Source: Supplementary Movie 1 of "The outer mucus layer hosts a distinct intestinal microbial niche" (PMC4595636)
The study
The authors colonize germ-free mice with one or two known bacterial species and compare the bacteria living in the outer mucus layer of the large intestine with the same species in the intestinal contents, looking at growth, gene expression and use of nutrients.

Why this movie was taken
It is the in vitro member of a set of three recordings of the same strain in different surroundings; the others are in colonic mucus and in fluid from the intestinal lumen. Here Escherichia coli MG1655 expressing green fluorescent protein (GFP) is filmed outside the mouse, in PBS according to the text. Green is GFP and marks the bacteria; it reports no activity. Single panel, two-photon time-lapse, one image per second; the full recording is described as 5 min. The printed clock, apparently min:s, runs from 01:35 to 03:16 in the usable frames. Scale bar 20 µm. How the sample was mounted is not stated.

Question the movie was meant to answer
Do the bacteria move in this medium, and if so, how?

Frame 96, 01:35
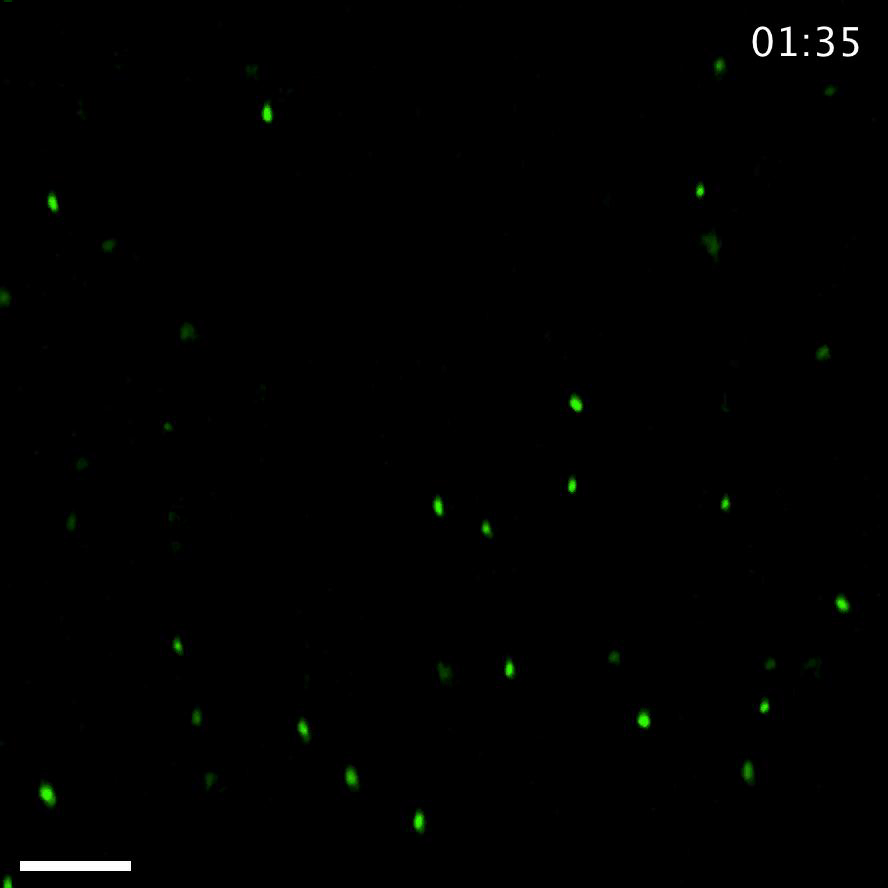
These are single *E. coli* MG1655 cells suspended in PBS, a salt solution with no carbon source and none of the mucin polymers they would meet in the colon. GFP marks the cell bodies, while the flagella that could drive them are unlabelled. In well-studied *E. coli*, proton flow turns the flagellar motors. Counterclockwise rotation bundles the filaments for a run, typically at 10–30 µm/s, and clockwise rotation breaks up the bundle for a tumble. Swimming can continue for a time in buffer on internal reserves, but flagellar expression varies with growth history and between MG1655 stocks. The recording asks whether these cells swim, only jiggle by Brownian motion, drift with the fluid or stay stuck, giving a reference for mucus and luminal fluid.

At 01:35 the population is sparse and dispersed, with no obvious clumps or chains. About twenty bright, compact bodies a few micrometres long lie near the focal plane, and fainter ones probably lie above or below it, so brightness mostly reads depth rather than physiology. Many bodies are elongated along a similar axis, which could reflect flow, shared drift or scanning distortion. Their compact outlines hint at little movement during each cell's brief scan, but one frame cannot establish motility; displacement between frames must decide.

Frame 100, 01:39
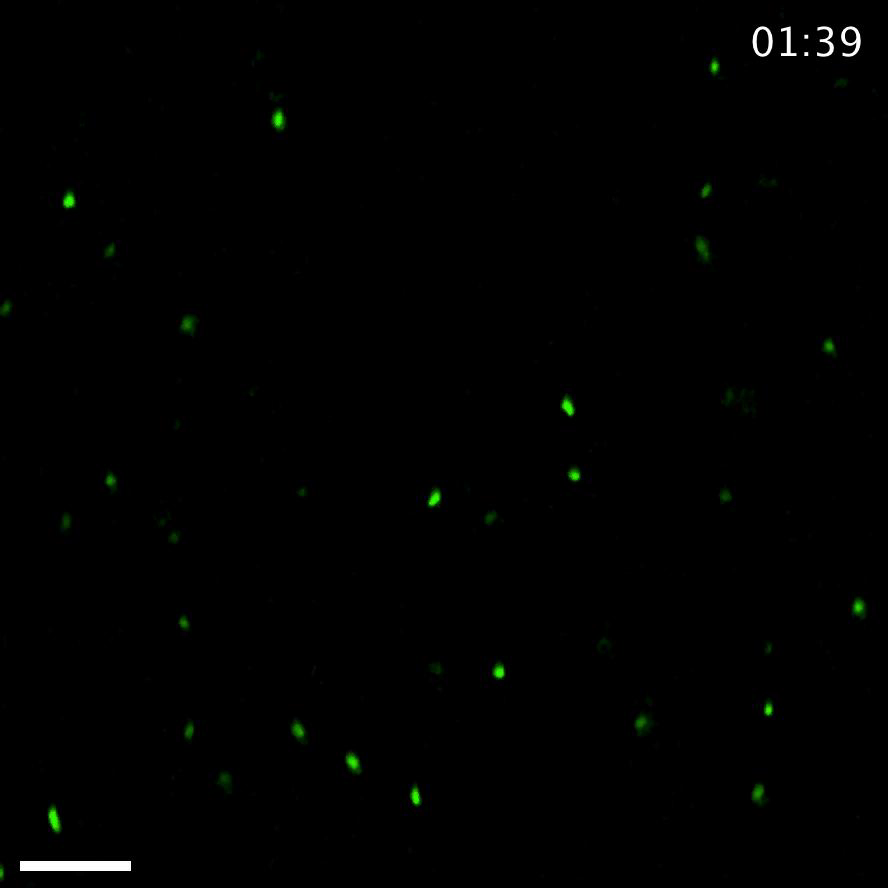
The *E. coli* cells are suspended freely but are not visibly swimming: thermal collisions with water molecules seem to be moving them. Nearly all the bright cells can be followed second by second, and over 4 s most end up only about 1–5 µm from where they began. A sustained run at the usual 10–30 µm/s would cover 40–120 µm. Neighbours move in unrelated directions and the average shift is close to zero, so shared flow explains little, and the similar axes noted earlier were not a sign of drift. The root-mean-square displacement, roughly 2.6 µm, is about what diffusion predicts for a cell this size in a watery medium.

Several cells also tilt between seconds, and some dim or brighten as they probably wander through the focal plane; neither change needs a working motor. Flagella may be absent, or present but idle; GFP cannot distinguish these. A rare fast swimmer could still be missed at one image per second.

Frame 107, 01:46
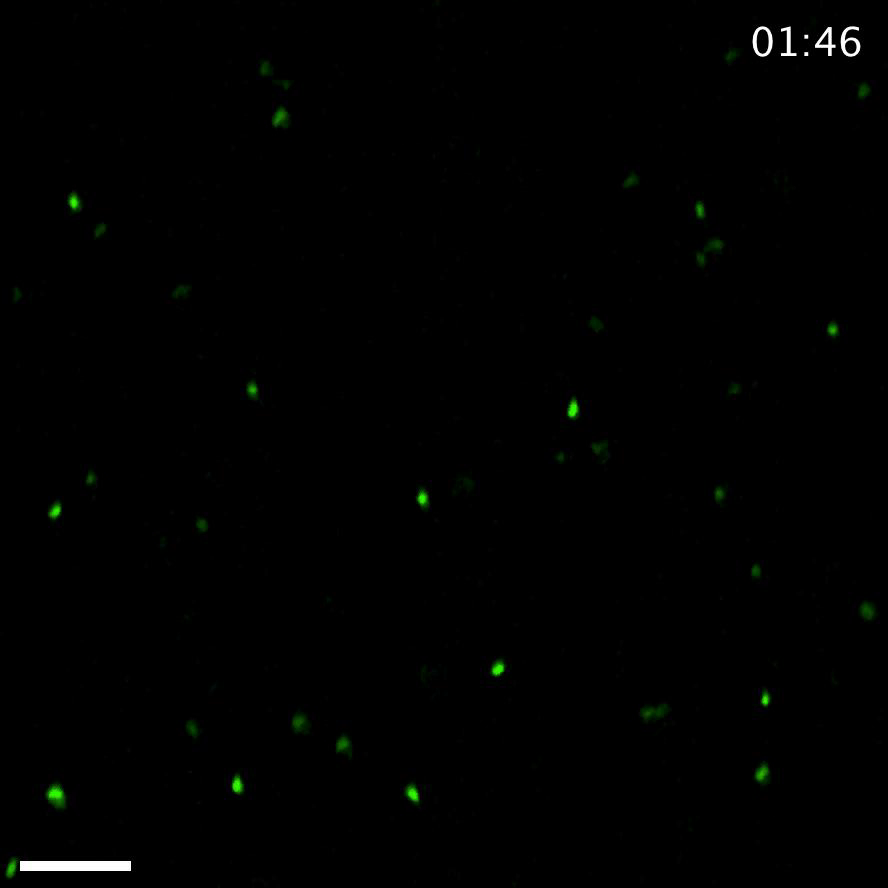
The *E. coli* cells are still wandering passively, and the longer interval strengthens the case for Brownian motion. Bright cells followed second by second end this 7 s mostly about 0.5–6 µm from where they began. Their root-mean-square displacement is roughly 3 µm, against 2.6 µm over the earlier 4 s. Diffusion predicts growth with the square root of time, to about 3.4 µm; steady swimming in a straight line would have given about 4.6 µm even at that slow pace. I now measure a slight shared shift of roughly 1.5 µm, so weak fluid or stage drift may add to the random motion, a small qualification to the earlier note.

The cells also wander in depth and turn. One faint body brightens within two seconds while barely moving sideways, another fades out, and a long rod becomes shorter and rounder, probably by tilting toward the optical axis. None of this needs flagellar thrust, and no run-and-tumble track appears.

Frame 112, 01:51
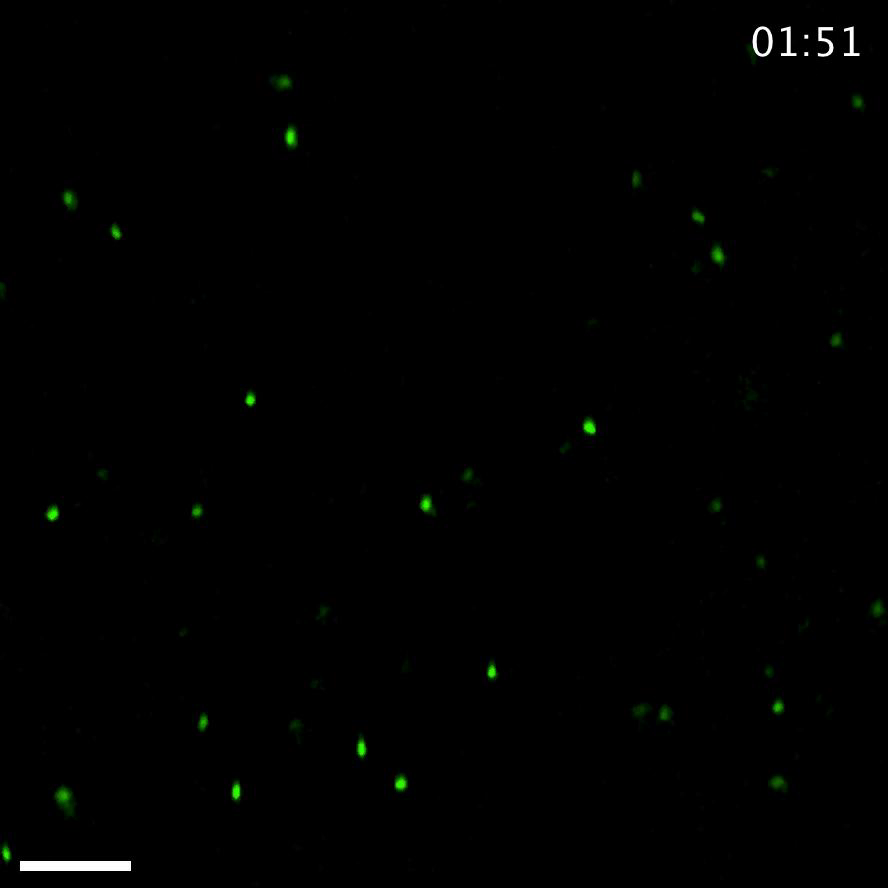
The *E. coli* cells keep diffusing passively, still without a run. Over 5 s I can follow about thirty, and they end roughly 0.5–4.5 µm from where they began, with a root-mean-square displacement near 2.3 µm. The shared shift is under 1 µm, so the drift noted earlier is now weak. The remaining motion gives a diffusion coefficient of about 0.2 µm²/s, reasonable for a bacterium of this size in water and implying little obstruction from the medium.

The cells also turn by thermal torque: one near the centre goes from upright to nearly sideways within 2 s, then back, yet barely travels. A tumble could reorient it too, but no run precedes or follows. Two faint neighbours that looked almost joined separate from about 2.5 to 4.5 µm, so they were probably neither stuck together nor an undivided pair. Several dim cells sharpen and brighten, probably by wandering into focus rather than making more GFP, which takes minutes.

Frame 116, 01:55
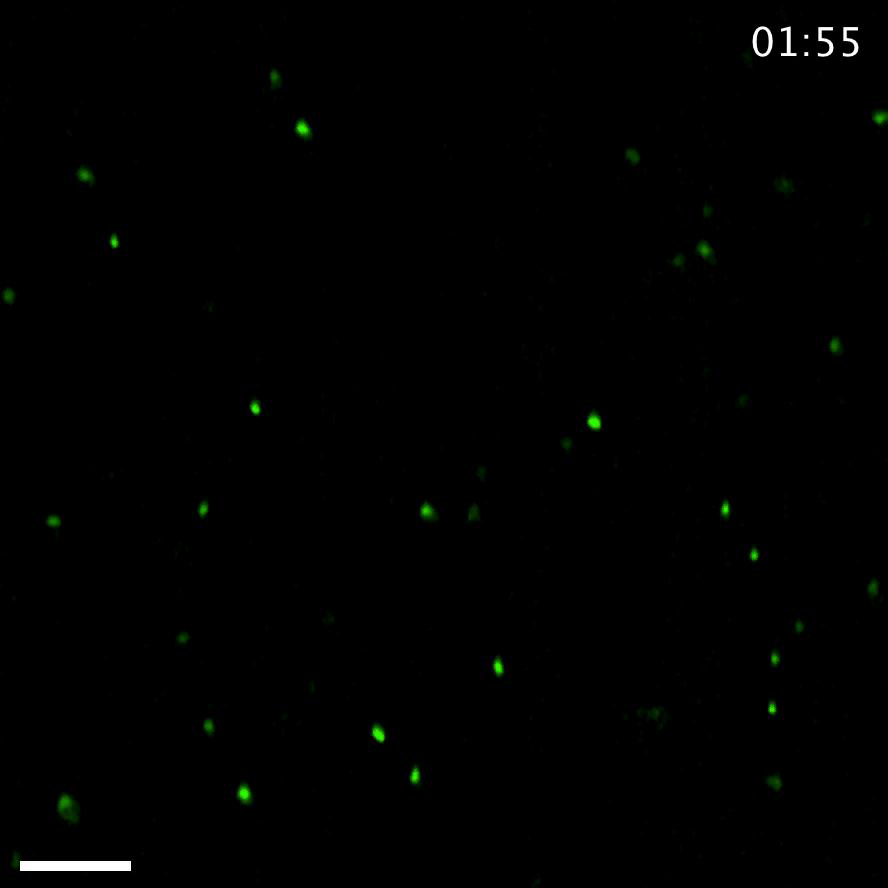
The *E. coli* cells are still moving as passive particles in PBS. Over these 4 s I can follow about 35; most end within 0.5–4 µm of where they began, with a root-mean-square displacement near 2.4 µm. The two farthest travellers cover about 5 µm. One climbs fairly steadily at just over 1 µm/s, but that is far below a normal run and within what diffusion plus the weak shared shift (about 0.6 µm overall) could produce. The intervals so far give a diffusion coefficient of roughly 0.25–0.4 µm²/s.

Orientation does not decide about propulsion. A bright rod in the lower half swings from one tilt through upright to the opposite tilt while moving about 4 µm. Its largest step, about 2 µm, lies roughly along its axis, yet it ends lying across its path. Rapid turning by thermal torque explains this, and the nearly common apparent axis of most cells is probably partly an imaging effect. The faint neighbours that had separated come close again and fade, suggesting independent wandering without lasting adhesion. Whether their flagella are missing or idle remains unknown.

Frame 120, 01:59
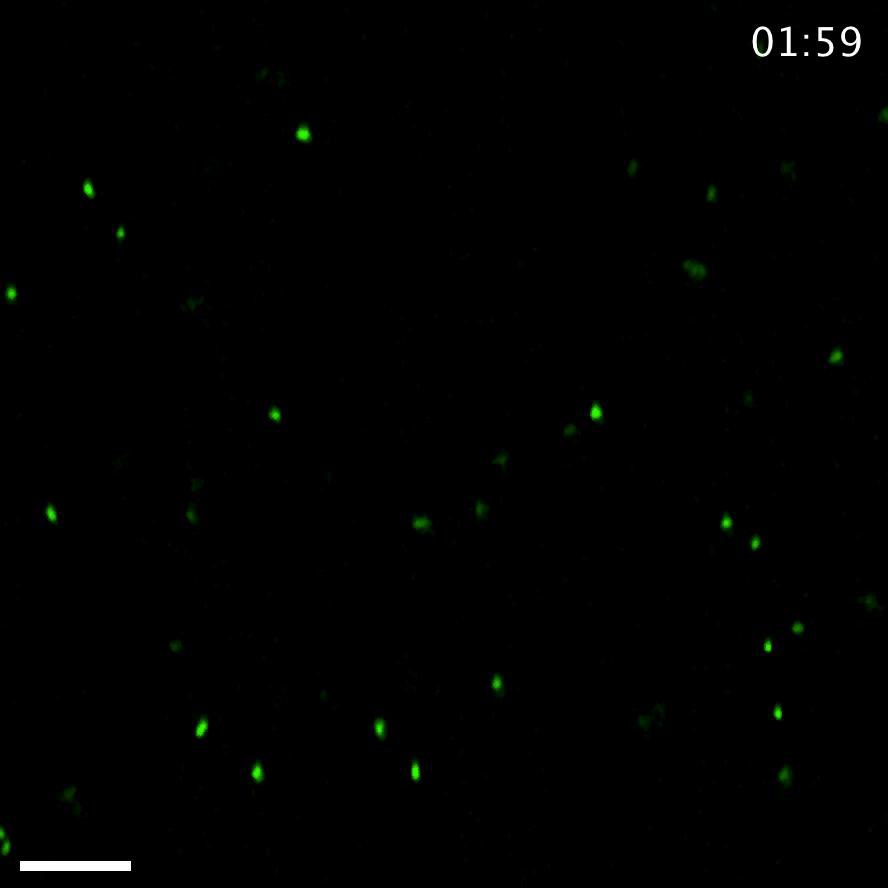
The *E. coli* cells continue to diffuse, with no run in PBS. Of about 34 cells followed over these 4 s, most end within 0.2–4 µm of where they began, and the root-mean-square displacement is again near 2.4 µm. The shared shift is only about 0.4 µm, so drift contributes little. The farthest travellers cover about 4.5 µm, within the tail expected of random steps. One cell left of centre moves nearly 4 µm sideways while it looks mostly upright, then almost stops in the last second. Thermal pushing would do this, although its apparent axis is weak evidence because nearly all the elongated cells look upright.

Two cells in the upper right approach from about 5 to 2 µm and now blur together. This is probably a chance encounter; whether they touch or stick cannot be told, since they may lie at different depths. Elsewhere some cells sharpen while a central one fades, consistent with diffusion in depth. The steady mobility over successive intervals suggests the cells remain free in the fluid, but flagellar state remains unresolved.

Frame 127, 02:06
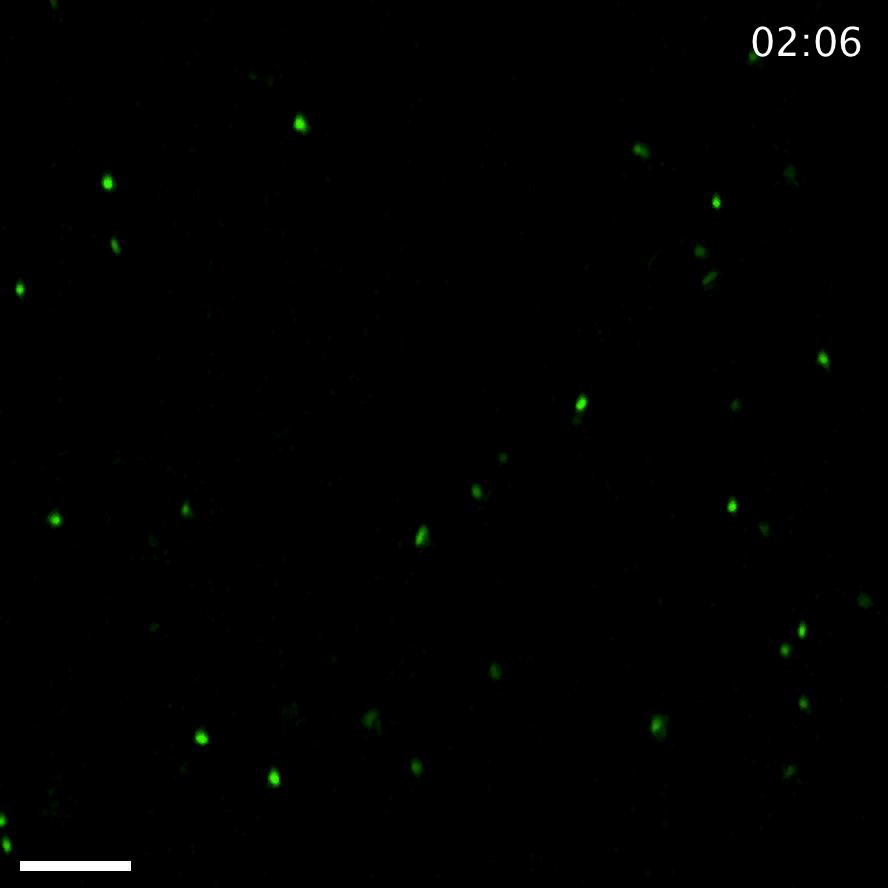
The *E. coli* cells continue to diffuse without swimming. Of about 30 followed over these 7 s, most end within 0.3–4 µm of where they began and the two farthest reach about 5 µm. The root-mean-square displacement is near 2.6 µm, little more than the 2.4 µm seen over the previous 4 s. Free diffusion would predict about 3.2 µm and steady swimming about 4.2 µm, so the motion shows no persistence; the shortfall is probably sampling error. The implied diffusion coefficient, about 0.24 µm²/s, stays in the earlier range, and shared drift is only about 0.7 µm.

The two blurred cells in the upper right have separated to about 5 µm, so their encounter left no lasting adhesion. One bright cell left of centre fades almost completely while another, lower right, brightens. Bleaching cannot easily explain both, but diffusion at this rate would carry a cell nearly 2 µm in depth, probably enough to cross the thin two-photon focal section.

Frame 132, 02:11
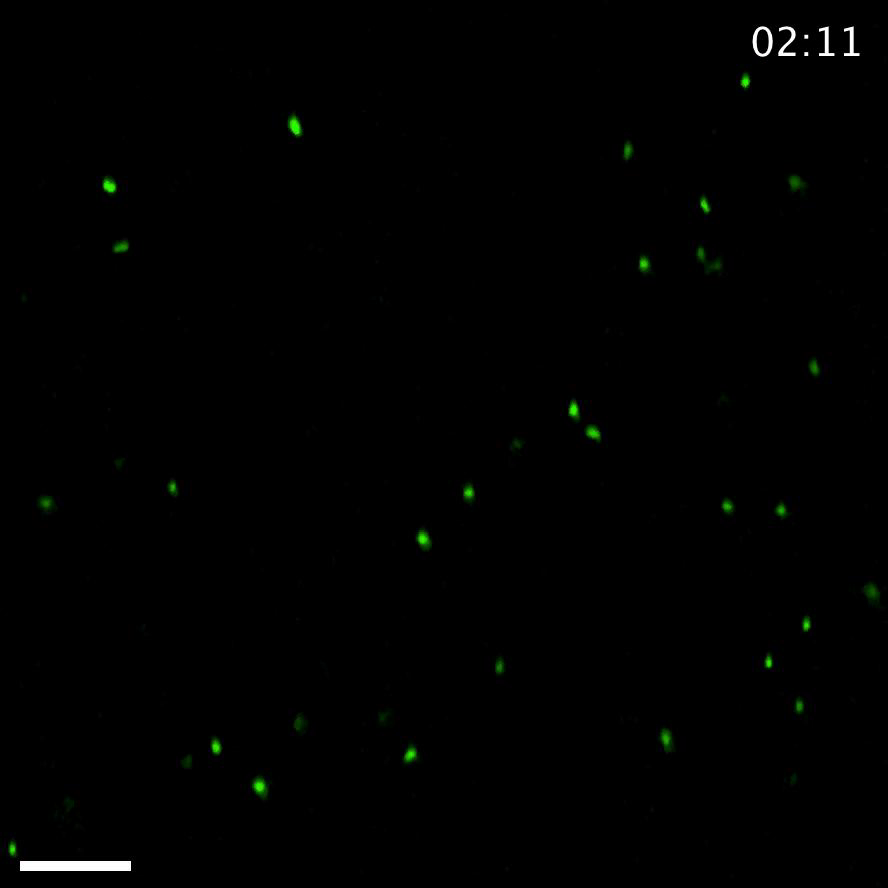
The *E. coli* cells are still undergoing Brownian motion, with no swimming run in PBS. About 35 can be followed over these 5 s; most end within 0.5–4 µm of where they began and the farthest reach about 4.6 µm. Their root-mean-square displacement, near 2.4 µm, implies about 0.3 µm²/s, within the earlier range. Shared drift has almost vanished, so flow is not supplying this motion.

Near the centre, a bright cell and its dim neighbour, which looked like one unit, part from about 3 to 5 µm while the dim one brightens, so they were probably separate cells at different depths. The upper-right pair closes again to about 3 µm, as slow diffusers often re-meet. A rod in the upper left turns sideways but travels only about 1 µm, consistent with thermal torque. One cell emerges from near invisibility while another at the left edge almost disappears, probably through movement in depth. Idle and absent flagella remain indistinguishable.

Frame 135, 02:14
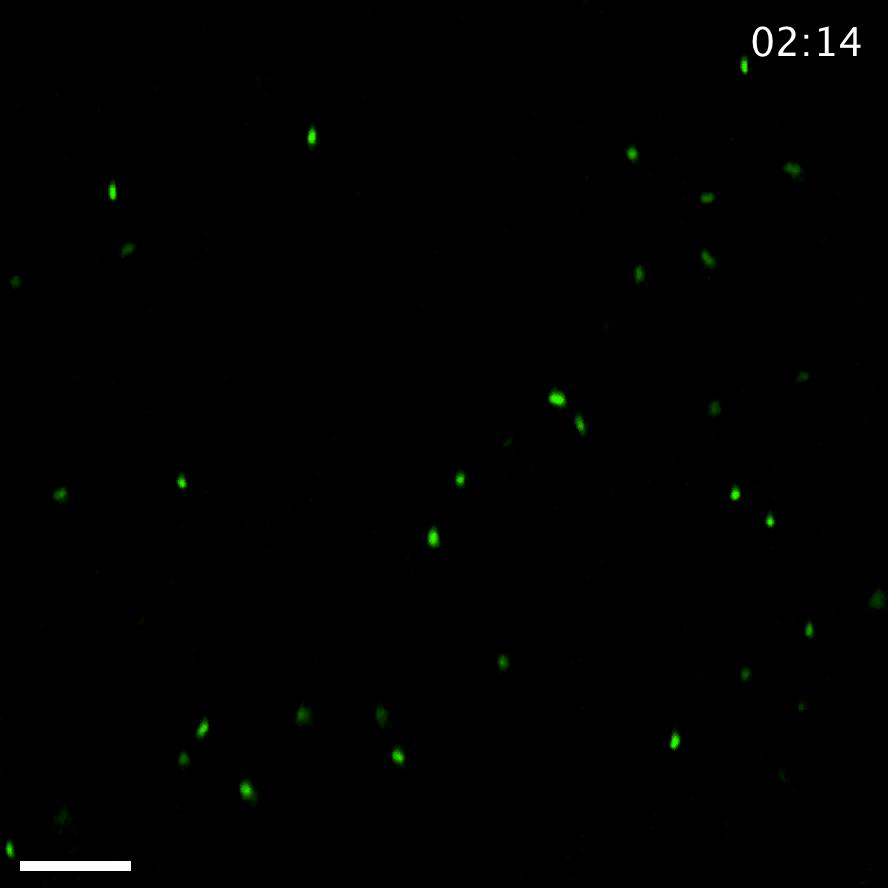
The *E. coli* cells remain passive Brownian particles, and again none makes a run. Of about 35 followed over these 3 s, most end 0.5–4 µm away, with a root-mean-square displacement near 2.4 µm and little shared drift (about 0.5 µm). This implies roughly 0.45 µm²/s, slightly above the earlier range, probably from sampling and position error over a short interval.

The farthest traveller, lower right, covers nearly 5 µm in three broadly similar steps of 1.4–2 µm. That is the most run-like track here, but it is well below normal swimming speed and within the tail expected from this many diffusing cells. The cell looks upright and so moves largely across its apparent axis, but nearly all the elongated cells look upright, so this says little about thrust.

In the upper left, a rod turns from sideways to upright within 1 s while moving about 1 µm overall, as thermal torque allows. The faded left-edge cell probably reappears, favouring movement in depth over bleaching. The upper-right pair blurs into one body again, so contact cannot be judged; the central pair stays apart, about 6 µm.

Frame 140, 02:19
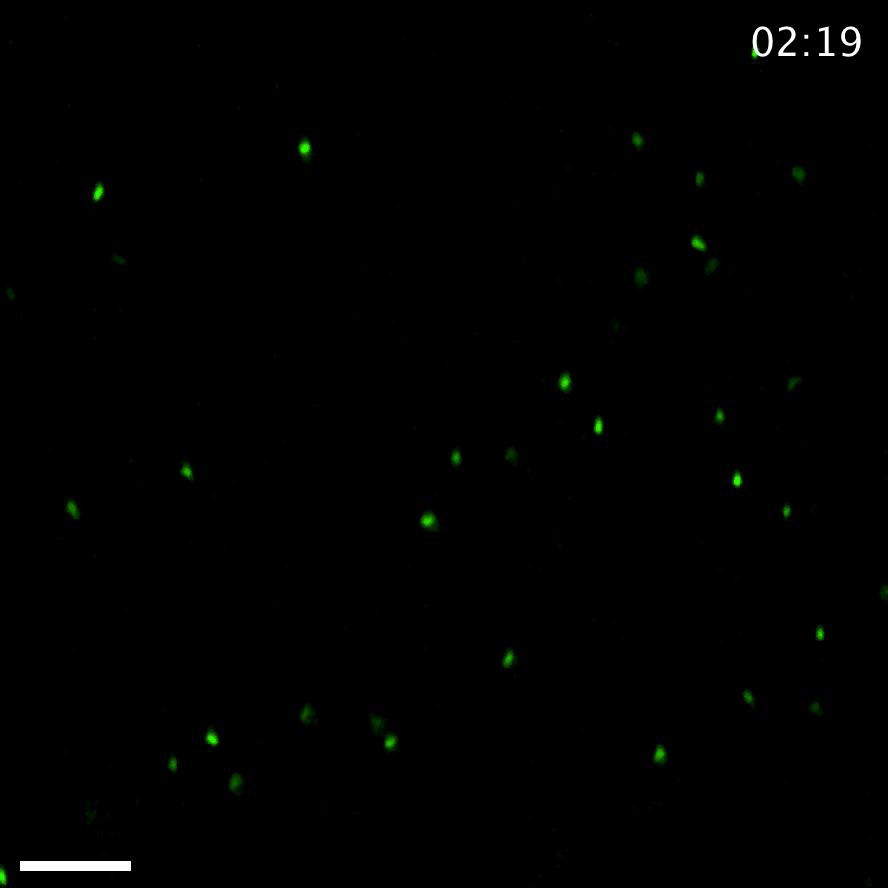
The *E. coli* cells still behave as a population of Brownian particles, with no sustained swimming in PBS. About 32 can be followed over these 5 s; most end 0.5–4 µm from where they began, with a root-mean-square displacement near 2.6 µm. That implies roughly 0.35 µm²/s, back inside the earlier range, and the shared shift has fallen to about 0.2 µm.

One dim cell at lower right is less typical: it stays within about 1.5 µm for 4 s, then appears about 4 µm away in the last second, slightly brighter. Diffusion gives a typical one-second step near 1.2 µm, so this is unusual. It could be a rare random step, a brief propelled spurt, or one cell leaving focus as another enters; one step cannot decide.

The blurred upper-right pair separates again, to about 5 µm, so this contact did not hold either. The central pair has spread from about 6 to 10 µm, as independent wandering predicts. A nearly invisible cell near the centre brightens, probably by moving in depth.

